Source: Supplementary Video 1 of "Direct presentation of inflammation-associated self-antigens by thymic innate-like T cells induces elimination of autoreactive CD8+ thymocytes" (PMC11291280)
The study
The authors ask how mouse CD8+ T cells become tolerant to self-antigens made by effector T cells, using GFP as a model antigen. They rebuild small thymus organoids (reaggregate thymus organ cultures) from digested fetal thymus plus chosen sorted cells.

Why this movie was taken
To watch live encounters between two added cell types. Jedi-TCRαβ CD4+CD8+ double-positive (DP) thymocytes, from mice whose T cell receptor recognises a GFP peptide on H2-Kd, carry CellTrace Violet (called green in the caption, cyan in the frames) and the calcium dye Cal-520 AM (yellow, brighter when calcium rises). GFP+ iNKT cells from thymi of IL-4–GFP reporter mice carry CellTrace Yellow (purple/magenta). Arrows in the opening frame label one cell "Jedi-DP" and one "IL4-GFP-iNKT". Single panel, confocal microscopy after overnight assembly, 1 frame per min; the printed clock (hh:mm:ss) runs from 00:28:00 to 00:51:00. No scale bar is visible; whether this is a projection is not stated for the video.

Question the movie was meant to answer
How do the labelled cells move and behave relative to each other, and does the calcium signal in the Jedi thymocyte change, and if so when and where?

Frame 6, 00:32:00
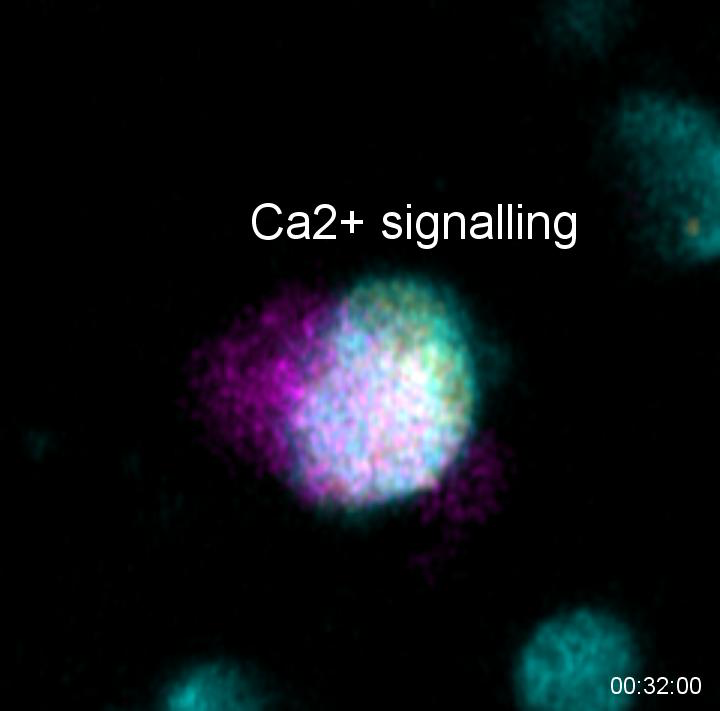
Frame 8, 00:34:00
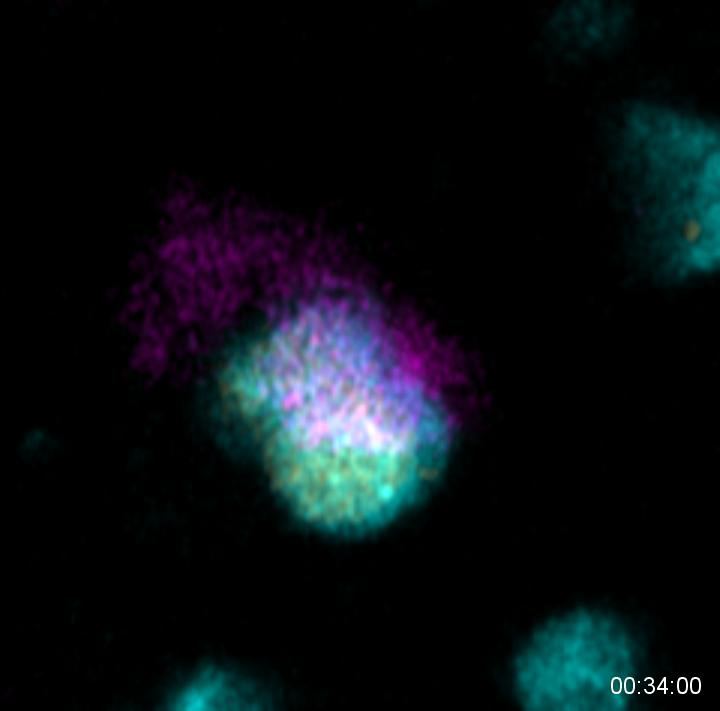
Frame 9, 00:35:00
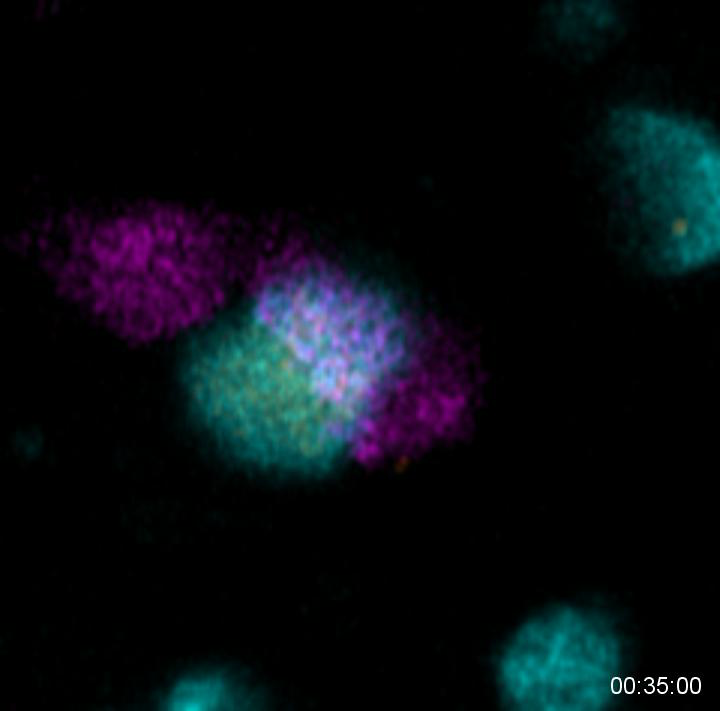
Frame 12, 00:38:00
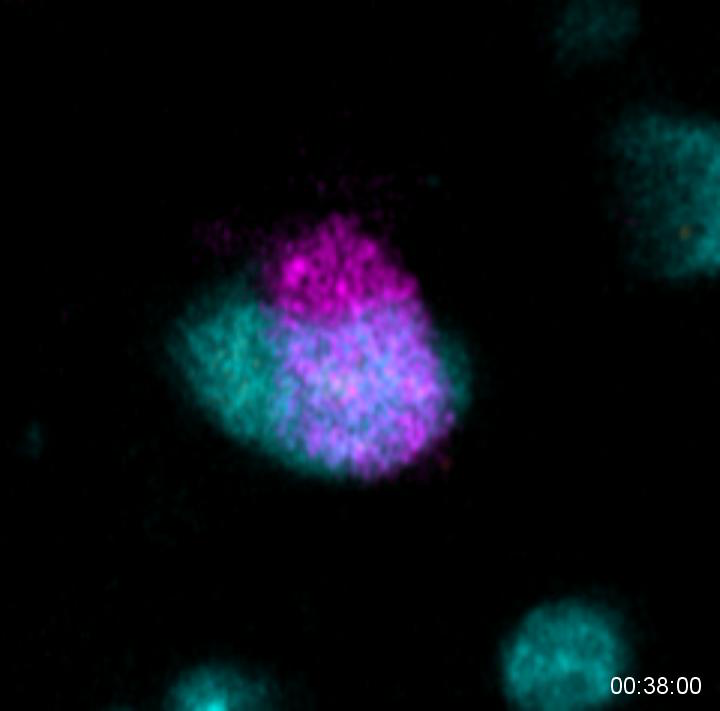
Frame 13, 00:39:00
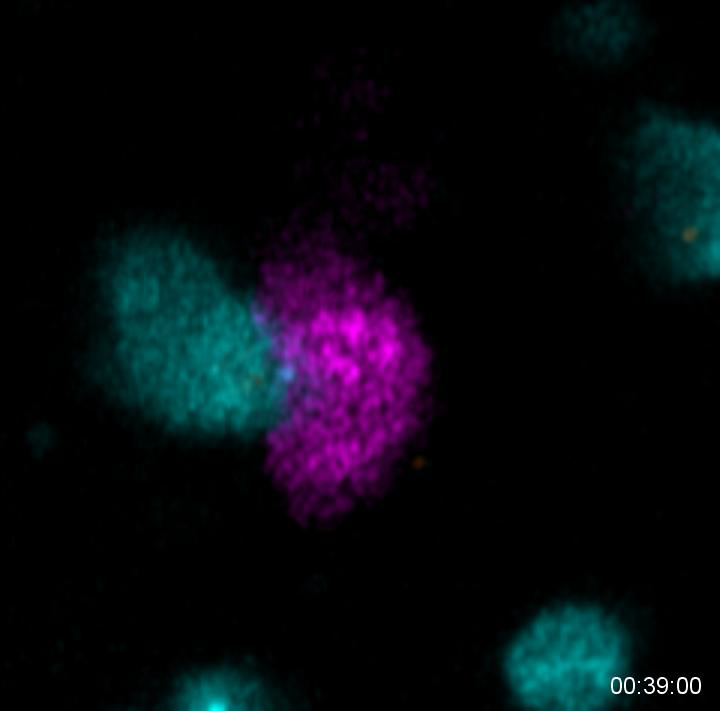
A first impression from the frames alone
First calcium episode switches off while the cells remain joined. Seen: relative to CellTrace Violet, Cal-520 falls at 36:00 and is near bystander level at 37:00-39:00, while the cells still share a straight border (37:00), a broad overlap (38:00) and a narrow contact (39:00). Violet is strong at 37:00, so focus alone does not explain it. Inference: productive signalling is terminated by something other than loss of adhesion, such as local antigen exhaustion, receptor downmodulation, inhibitory signalling, or a rotated contact that no longer brings receptor and peptide together. Intermittent rather than sustained signalling could matter for the fate of a self-reactive DP cell.

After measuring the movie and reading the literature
Calcium signal fades before cells visibly part
In one developing T cell, the first of two calcium flashes faded to the display floor over about three minutes while the cell still appeared to touch its antigen-bearing iNKT partner, and it flashed again about seven minutes later, an example of the on-off signalling already known in T cells.

A decisive test is missing: the movie gives no depth, so whether the membranes touched when the signal ended cannot be settled.

A Jedi thymocyte meets a GFP-expressing iNKT cell, flashes calcium, goes quiet, separates and flashes again. The first reader said the first flash ends while the cells are still joined. In the projected image that is right, for 1 of 2 flashes in one cell.

With the dyes unmixed, Cal-520/CTV is 0.02 at 28:00, 0.91 at 30:00, 0.32-0.40 from 31:00 to 34:00, then 0.25, 0.17 and 0.026 at 35:00, 36:00 and 37:00, and near floor to 43:00. Two bystanders stay at or below 0.04, and CTV does not dim during the fall to 37:00. At four mask thresholds the outlines stay joined through 39:00 and are apart at 40:00. Overlap does not hide calcium: it reads 0.87 at 44:00 against 0.016 at 38:00.

Several measurements limit the claim. Over 16 touching frames calcium rises with overlap (rho 0.67), and the second flash fades as overlap is lost (rho 0.94, six frames). The first episode alone is inconclusive (rho 0.41), and the strongest exception is a single frame, 38:00. None of the 3 other movies shows a full offset in contact: Video 3 shows a partial decline in one pair at high overlap, Video 4 fluctuates, and Video 2, without antigen, never signals. Also, 'off' means the display floor; the paper's traces are modest fold changes over a baseline.

The cause is untested. The cells change sides within minutes, and the same Jedi cell flashes again at 44:00, which argues against lasting receptor loss or antigen exhaustion. An ordinary transient in a shifting contact fits best; contact reduced in depth is the main rival. Active inhibition has no specific support.

The paper partly shows this already. Fig. 6d prints the 39-minute frame, abutting and not yellow, between two flashes. Extended Data Fig. 6g plots cells rising, falling and in some cases rising again within twenty minutes, without contact state. The text speaks only of whether calcium occurs and how long contacts last.

The nearest paper I opened, PMC3784497, reports oscillating, mostly transient calcium in T cells touching presenting cells; PMC8116051 reports serial, minutes-long events in thymocytes. What is left is one timed example in a new cell pair. Plotting 3D contact area per minute beside each trace of Extended Data Fig. 6g would test whether it is general.

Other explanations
1. Productive contact was already reduced or lost in depth by 36:00-37:00; overlap is partly projection. For: analysis used maximum projections; calcium follows overlap overall and in episode 2; overlap is only 0.29 at 37:00. Against: edges abut at 37:00; 3D validation by the authors; overlap 0.63 at 38:00 with O/C 0.03. About 25%. Not excluded.
2. Active termination (receptor downmodulation, inhibitory receptor, local antigen exhaustion) in an unchanged interface. For: low calcium at 38:00 despite large overlap. Against: strong re-firing at 44:00, apparently with the same partner; geometry is not unchanged; no receptor or inhibitor readout. About 8%.
3. Artefact (focus, bleaching, unmixing, cell swap) making the fall. Against: CTV holds through 37:00, bystanders flat, signal returns, overlap signal detectable when present. About 2%. The black level does exaggerate 'off': the paper's traces are peaks of at most about 2.7-fold over a non-zero baseline.

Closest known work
- PMC3784497 (opened in passages; nearest): T cells in contact with antigen-presenting cells give oscillating, mostly transient calcium, not a sustained rise. Same behaviour; differs in mature CD4 T cells and COS-7 presenters.
- PMC11291280 (source, opened): still frame and the same class of traces; offset before separation not discussed.
- PMC8116051 (opened in passages): serial, transient, minutes-long calcium events in thymocytes; positive selection, no labelled presenter.
- PMC6525199 (opened in passages): single-thymocyte calcium with distance to DC or mTEC in negative selection, including sustained signalling at a stable contact and contacts without activation; other presenters, single-positive cells.
- PMC3660248 (opened in passages): calcium rise and arrest of DP thymocytes on deleting peptide; ubiquitous antigen.
- PMC9942117 (not opened, abstract opening): T cells integrate separated calcium elevations.
Left as new: one timed example of the fade during apparent contact in a DP thymocyte-iNKT pair.

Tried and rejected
- My first statement that overlap and calcium are uncoupled: tested and withdrawn; rho 0.67 over 16 touching frames, 0.94 in frames 16-21, 0.41 (not significant) in episode 1.
- Focus or bleaching as cause of the fall: rejected by CTV to 37:00, flat bystanders, return at 44:00. CTV does drop at 39:00-42:00 (71 to about 50).
- Orange hidden under magenta: rejected (0.87 at 44:00).
- Unmixing factor: no effect over 0.3-0.5. Mask threshold: joined to 39:00 at all four; contact at 42:00 depends on threshold, so silent re-contact is secure only at 43:00 (O/C 0.033), which may simply be the start of the next rise.
- Jedi cell swap: steps about 60-130 px/min for a cell about 200 px wide.
- Second iNKT cell at 34:00-36:00: two magenta lobes but one connected mask, total magenta 282-319 against 413-429 later; a single stretched cell is likelier, not proven.
- CTV sharpness as depth cue: uninformative.
- Video 3 first segmentation followed the wrong cell in some frames; re-tracked, and frames 43-57 (cells out of view or lost) discarded.

